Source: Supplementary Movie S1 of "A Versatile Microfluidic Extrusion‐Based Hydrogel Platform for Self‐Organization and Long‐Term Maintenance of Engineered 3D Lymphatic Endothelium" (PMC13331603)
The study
The authors use coaxial microfluidic extrusion to make tubes with a porous alginate shell around a core of hydrogel and cells. They seed the core with primary human dermal lymphatic endothelial cells (HDLECs) and study how the cells behave in 3D culture.

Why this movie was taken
It follows living cells in the four-component core matrix: gelatin (part of it rhodamine-labelled), Matrigel, hyaluronic acid and fibrinogen. Cells were suspended in the core at 1 million per mL at extrusion; the standard culture is static, without flow, with medium renewed every 48 h. This is brightfield, a single grey panel, so the rhodamine label is not seen and no marker is shown. Two tube lengths cross in the field. Images were taken every 3 h with an Incubascope, a microscope inside the incubator; the printed clock runs from 24 h to 708 h. The caption gives a 100 µm scale bar, but none is visible in the first and last frames.

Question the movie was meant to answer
What do the cells and the core of the tubes do over about four weeks of culture?

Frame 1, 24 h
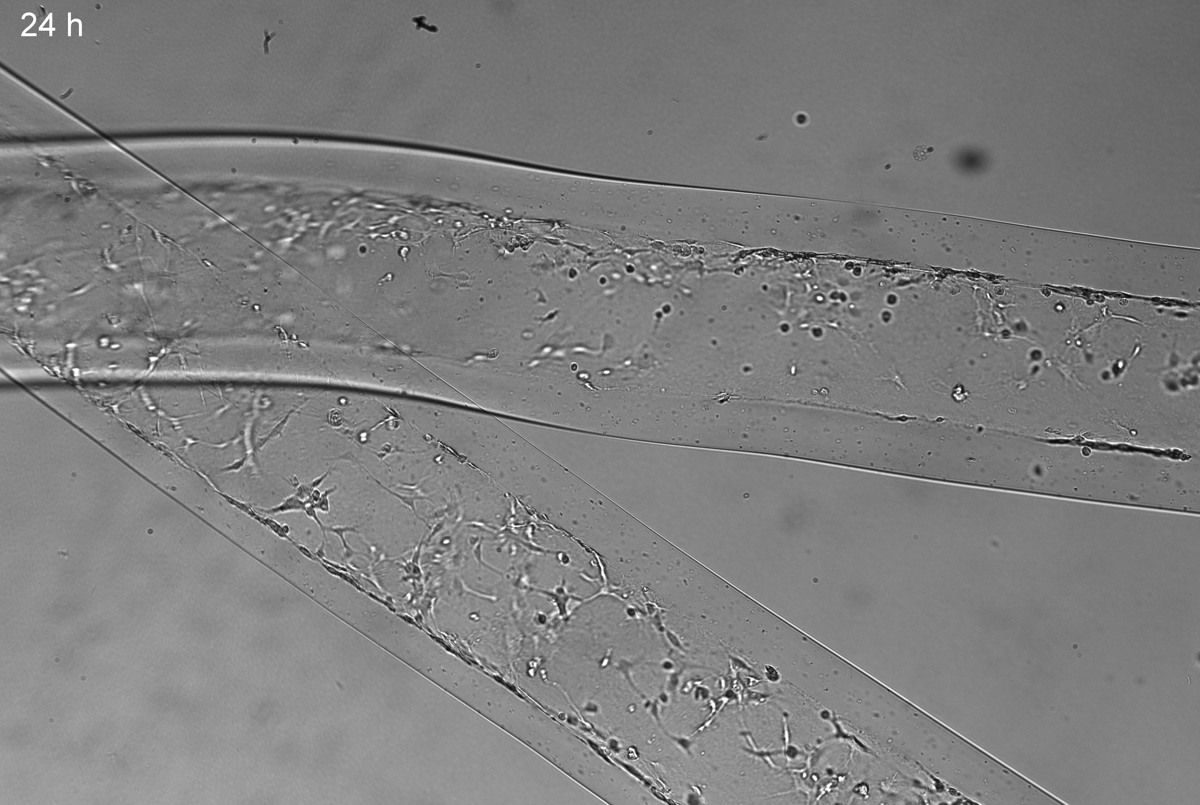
Lymphatic endothelial cells normally line the thin-walled capillaries that drain tissue fluid, and here they must organise inside a soft core without flow to guide them. The core offers them footholds: gelatin and fibrinogen carry integrin-binding sites, Matrigel supplies laminin and collagen IV, and hyaluronic acid is a ligand for the lymphatic receptor LYVE-1. The alginate shell lets nutrients through but gives mammalian cells almost nothing to grip, so it should act as a porous boundary. The movie asks whether scattered cells can assemble, survive and remodel this core over four weeks, by forming cords, lining the wall or pulling the matrix together.

By 24 h the cells have already left the rounded shape of a fresh suspension. Many have spread and sent out branched processes through the core, and in the obliquely lying tube several touch to form an early, open meshwork. Others lie elongated in dense rows along the core–shell border, probably because they adhere to matrix there and are guided by the edge. The shell itself holds no spread cells. Assembly is uneven: the other tube keeps more round cells and bare core, and brightfield cannot say whether these are dying or simply unattached. Nothing yet shows a lumen.

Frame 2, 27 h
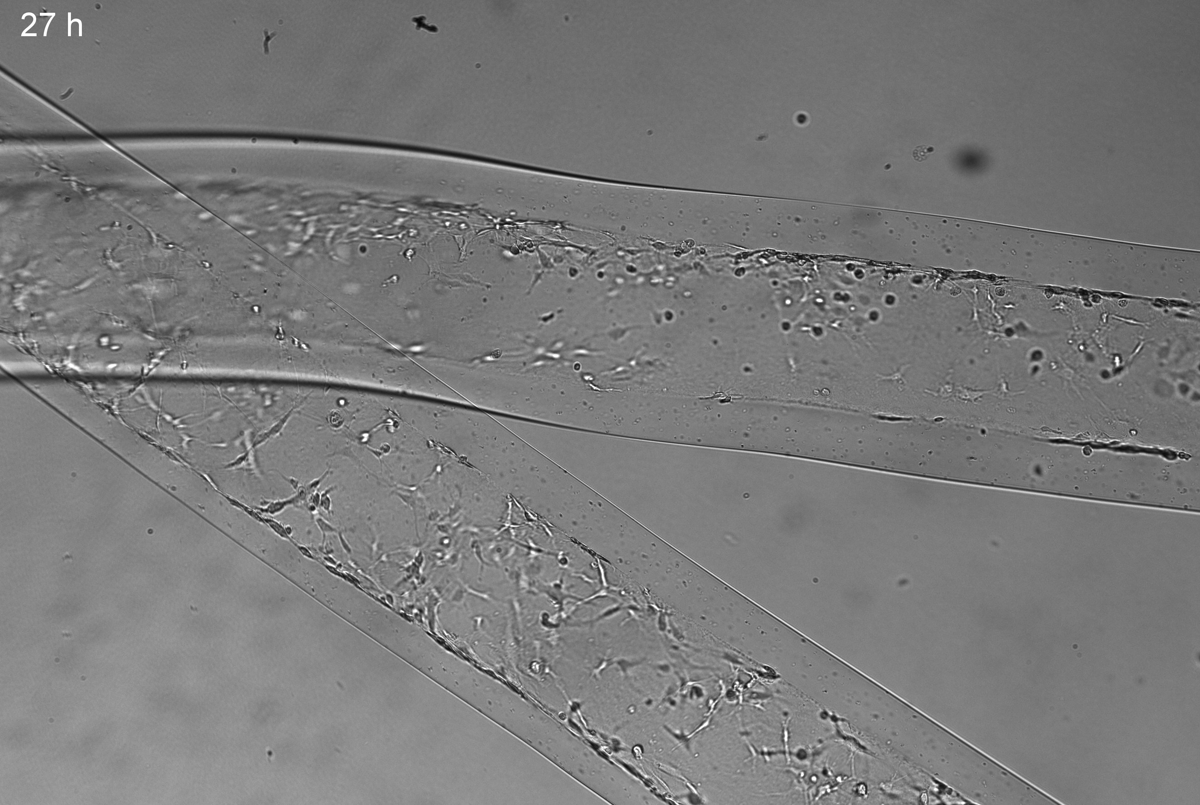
The endothelial cells are actively probing the core: over three hours they reshape their processes while the overall arrangement barely changes. In the oblique tube, a spindle-shaped cell stands out as a longer, more continuous strand through the core, while the small star-shaped cluster beside the border keeps its place and its contact with the border row but rearranges its arms. This is probably the usual cycle of actin-driven protrusion, integrin attachment and myosin-driven retraction, with contacts to neighbours or matrix helping some arms persist. Part of the apparent lengthening could come from a slight focal shift.

The border rows persist. Both tubes already narrow by about 1–1.5% in outer width, mostly in the almost cell-free shell, while the core stays within about 1% of its width. That points to the alginate settling in the medium rather than to cells compacting their matrix. Many round cells in the other tube also stay round and nearly in place, which makes late spreading less likely for them but does not prove death. The meshwork remains open, with no visible lumen.

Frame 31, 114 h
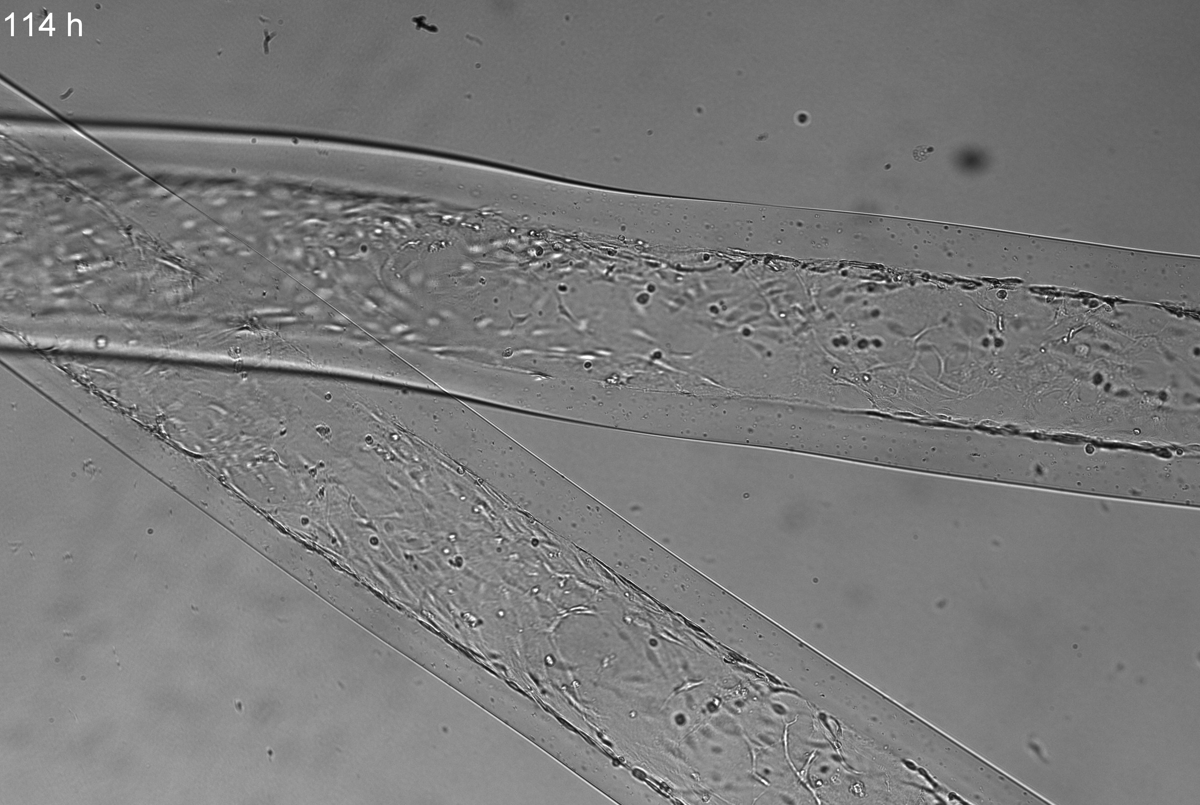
The endothelial cells are changing from an open meshwork into crowded, elongated cells that increasingly line the core's boundary. In the oblique tube the star-shaped cells that dominated at 27 h are largely gone by 72 h. One long arm still crosses toward the opposite border around 72–84 h, but is lost by 114 h, so many of the early bridges were temporary. Spindle-shaped cells now lie largely along the tube axis, and both borders carry longer rows. The other tube is catching up: its bare core has gained spread cells and its sparse border row has extended, although round cells remain.

Migration toward the wall, probably with some proliferation, could explain this. Cells may lose interior anchors as the matrix weakens. A companion recording of the rhodamine-gelatin in these tubes shows the core signal of the initially sparse tube down to about three quarters of its 24 h value, though bleaching or leakage could add to that loss. A wall lining seen face-on would also look like cells filling the core, so a lumen remains unproven.

Both tubes have become about 6% narrower since 24 h, roughly half or more of it within the first day. The core has lost several per cent, but the nearly cell-free shell has thinned too, so alginate shrinkage explains this better than cells compacting their matrix.

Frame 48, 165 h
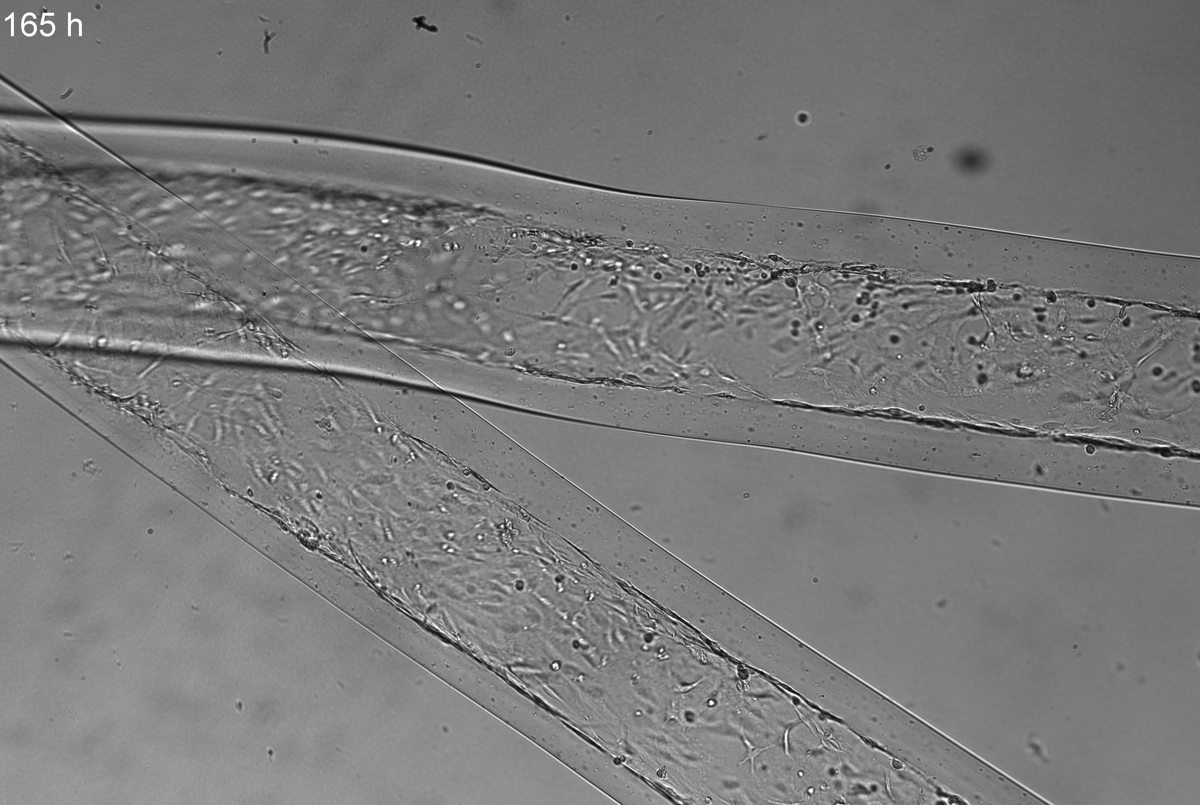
The endothelial cells keep migrating and rearranging within a population that is becoming more evenly spread, rather than locking into a fixed network. In the initially sparse tube, spread cells now occupy much of the former bare core, and the lower border row reaches farther toward the crossing. In the oblique tube, the border row under the crossing also looks more continuous, while a branched cluster persists beside it. Near that crossing, curved cells outline an oval patch from about 126 h. It is clearest around 138–162 h, and by 165 h elongated cells cross it and its outline is less complete, though cells still arc around the same place. It is being remodelled without having gone, and it is no proof of a lumen.

Loose contacts and repeated adhesion turnover probably allow this traffic; proliferation may contribute, but no division can be identified. Many round cells persist but change position, so my earlier impression that they stay put no longer holds. They may be weakly attached, carried by neighbours or freed by a softening matrix. The core's width shows almost no further change over these two days. Cells distributed across its face could be a wall lining or interior cells, so a lumen remains unresolved.

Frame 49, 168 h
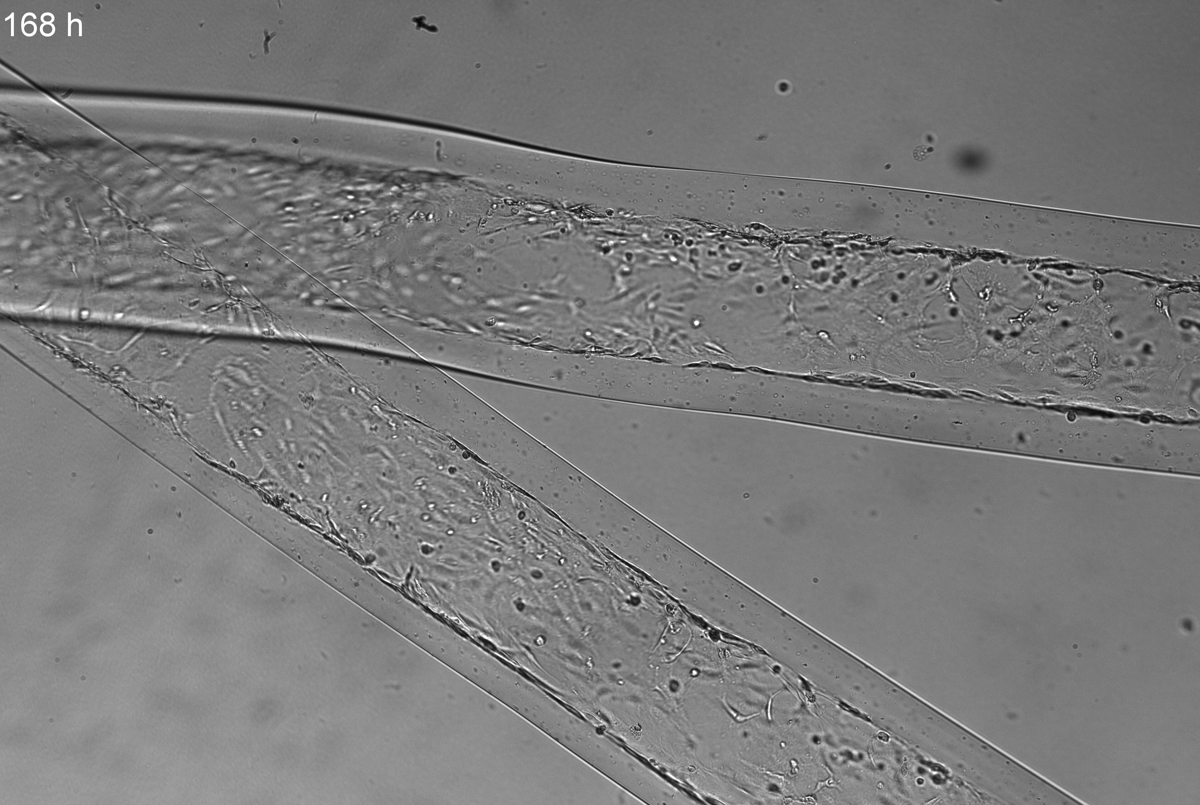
The endothelial cells around the oval patch near the crossing redraw its edge as a smoother, more continuous margin, so this patch is a persistent arrangement that loosens and tightens. In the oblique tube, the elongated cells that crossed it at 165 h now sit within a rounded outline, with a cleared strip between it and the border row. A smoother patch partly edged by cells also shows in the other tube beyond the crossing, and thin curved outlines appear among its round cells.

Such edges suggest linked cells under tension, probably through junctions and actomyosin, where adhesions or the softened matrix give way. They could also mark a torn or detaching gel surface. Both tubes have shifted together, perhaps during a medium change, and that handling or a slight refocus could have sharpened the edges.

The border rows stay attached and the core's width is unchanged, so this is local rearrangement rather than compaction of the whole core. Nothing here shows that the patches are lumens.

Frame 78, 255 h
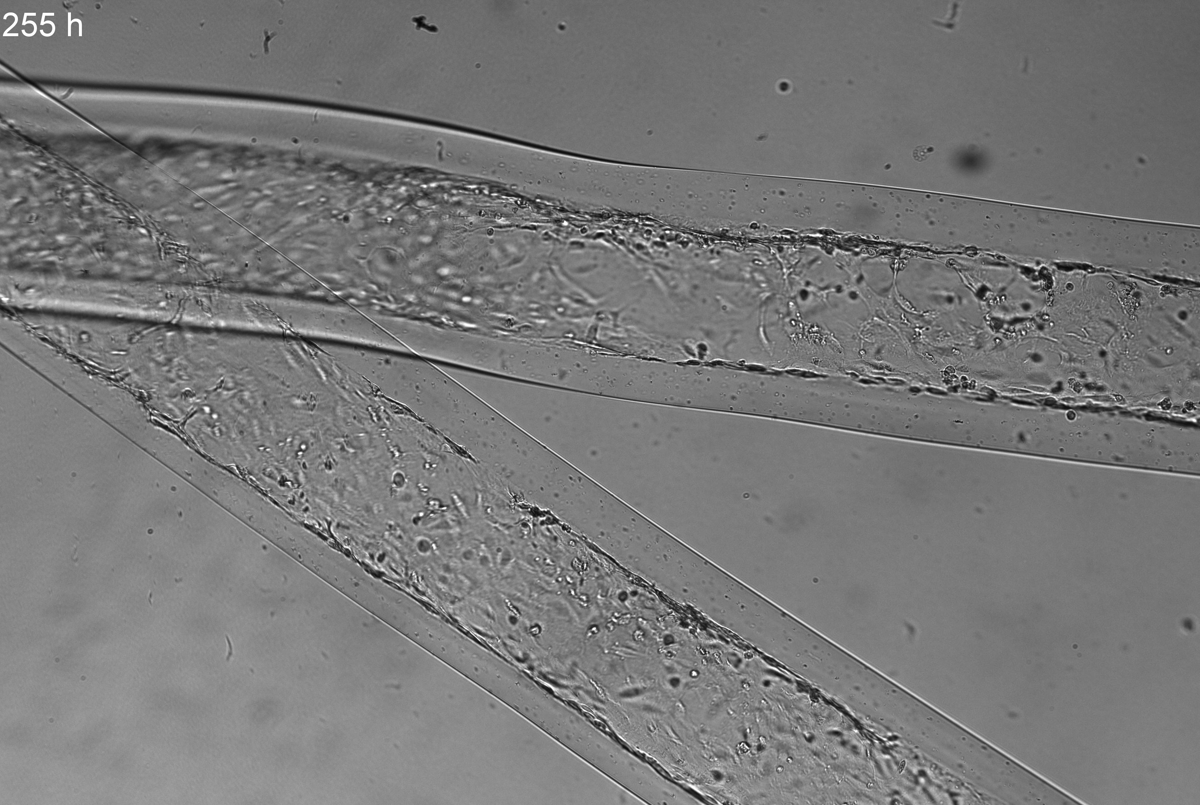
The endothelial cells keep turning over their arrangement, and more of them now round up or gather in clumps instead of staying spread. In the oblique tube, the oval margin near the crossing stays recognisable until about 240 h, then breaks up, and by 255 h scattered round and short spindle cells occupy the area. It lasted some four to five days, so it was no focus effect, but it did not mature into a stable lumen. The opposite border row now has a short gap farther from the crossing, suggesting that even wall cells can lose adhesion or be pulled aside.

In the other tube, dispersed round cells have partly collected into dark clumps, with branched cells joining or surrounding them from about 225 h. Contractile neighbours may be sweeping weakly attached cells or debris together in a softening matrix. The companion recording of rhodamine-gelatin supports matrix loss: the core signal in this tube is below half its 24 h value, bleaching not excluded. Bright gelatin specks now coincide with granular clusters and wall cells, as expected if cells take up or hold gelatin fragments. Rounding could mean detachment, death or division, which brightfield cannot separate. Most border rows persist and the core's width holds steady, so remodelling remains local.

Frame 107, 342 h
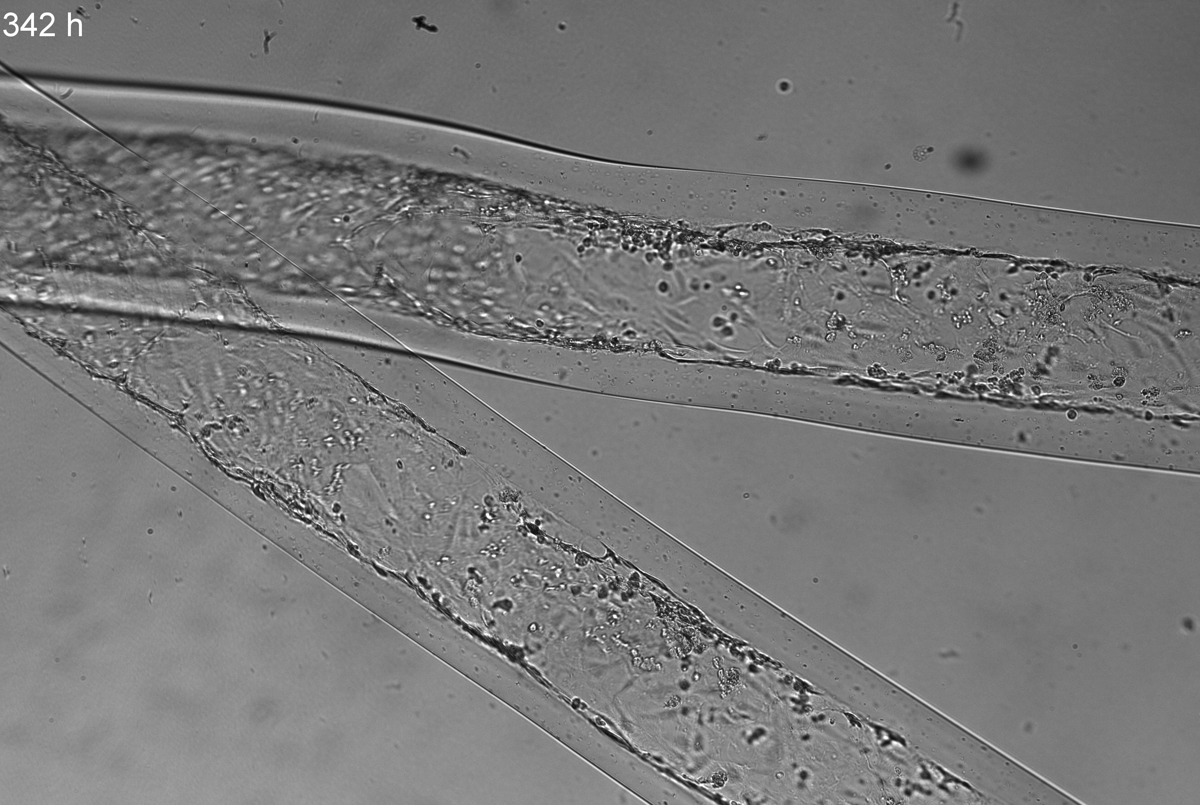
The endothelial cells are in dynamic upkeep rather than building a fixed network: the wall rows last while interior bridges and clumps come and go. In the initially sparse tube, a long thin strand spans part of the core near the crossing at about 285 h and is gone by 300 h. From about 330 h, linked cells form a curved strand in the same stretch that almost spans the core at 336 h and edges a smoother area; it is still there, partly broken, at 342 h. The dark clumps of 255 h also break up and regroup elsewhere, so they were not the start of steady aggregation as I suggested. Such mobility fits weakly held cells or debris in a softened core, perhaps moved by neighbours or medium changes.

Between the clumps, pale, broad, elongated cells now stand out in both tubes, probably flattened on the core's boundary and seen face-on, which favours a lining but does not prove a lumen. Fine granular clusters are more evident and may be dying cells or fragments. The oblique tube's upper row still shows a gap at 342 h, and the core keeps nearly its full width.

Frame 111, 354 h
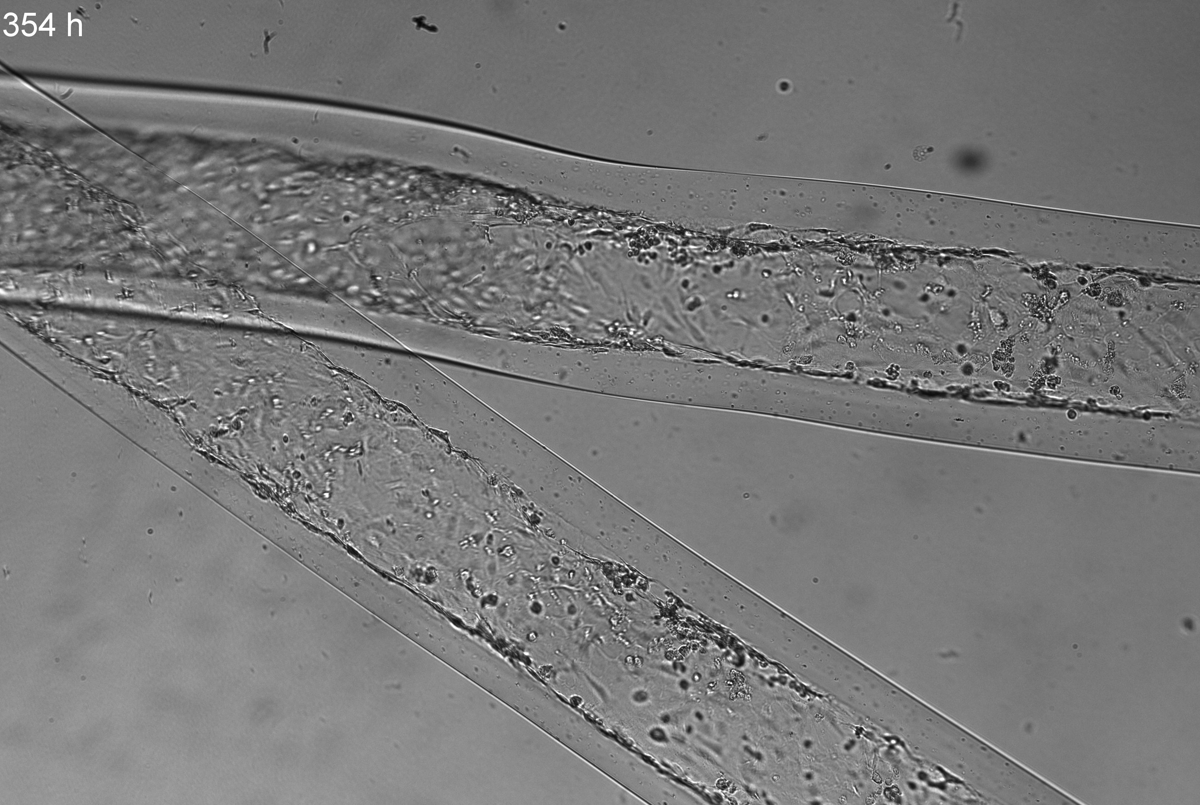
The endothelial cells appear to repair their wall row while loosening their bridges across the core, so the border is the favoured place to hold on. In the oblique tube, the gap in the upper row begins to fill at about 348 h, and by 354 h cells dot most of it. The earlier loss of cells there was therefore reversible. Neighbours probably crawled in along the exposed matrix edge; proliferation could contribute, but no division can be identified.

Interior links are less secure. In the other tube near the crossing, the curved strand present since about 330 h is drawn into a tighter bend at 345 h and comes apart at its middle by 348 h. Thin branched processes keep its place, and by 354 h some of them again slant to the lower wall along the edge of the smoother area. The arched strands below the crossing in the oblique tube also give way to scattered short cells. Release of weak anchors under actomyosin tension would fit this speed, though strands may also leave the focal plane. The core's width is unchanged, and a lumen remains unproven.

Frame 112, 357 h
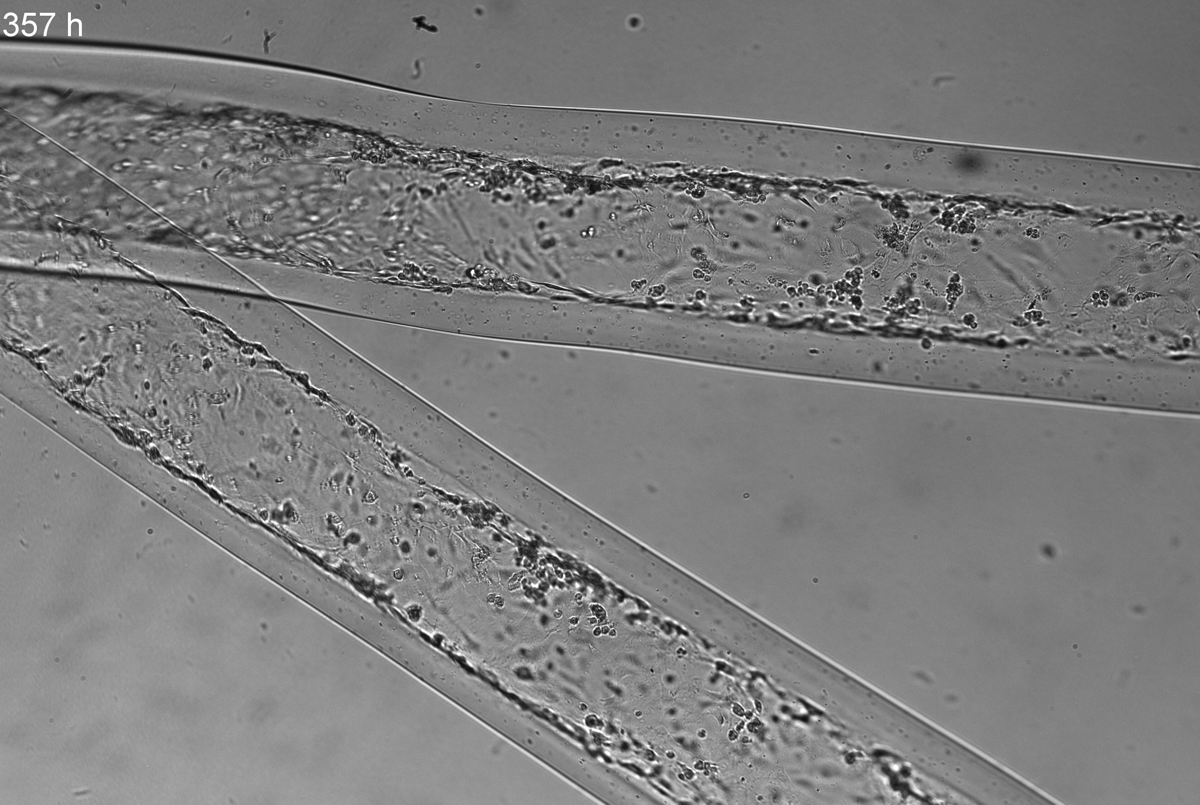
The endothelial cells stay anchored while both tubes are displaced together, probably during handling or a medium change. The wall rows travel with their tubes and remain lined up along the core–shell border, so the lining holds better than a loose deposit would. In the oblique tube, the short arm reaching inward from the lower row keeps its attachment through the move, and thin branched processes persist in the other tube near the crossing.

The larger clumps also keep nearly the same positions relative to the walls. I described clumps as weakly held, but many must be tethered to matrix or neighbouring cells, or confined by gel that still has some stiffness. Smaller round cells shift more.

The wall rows look darker and more beaded, and the core between clumps clearer, but a refocus accompanies the move, so neither thickening of the lining nor cell loss can be claimed. The core's width is unchanged, and a lumen remains unproven.

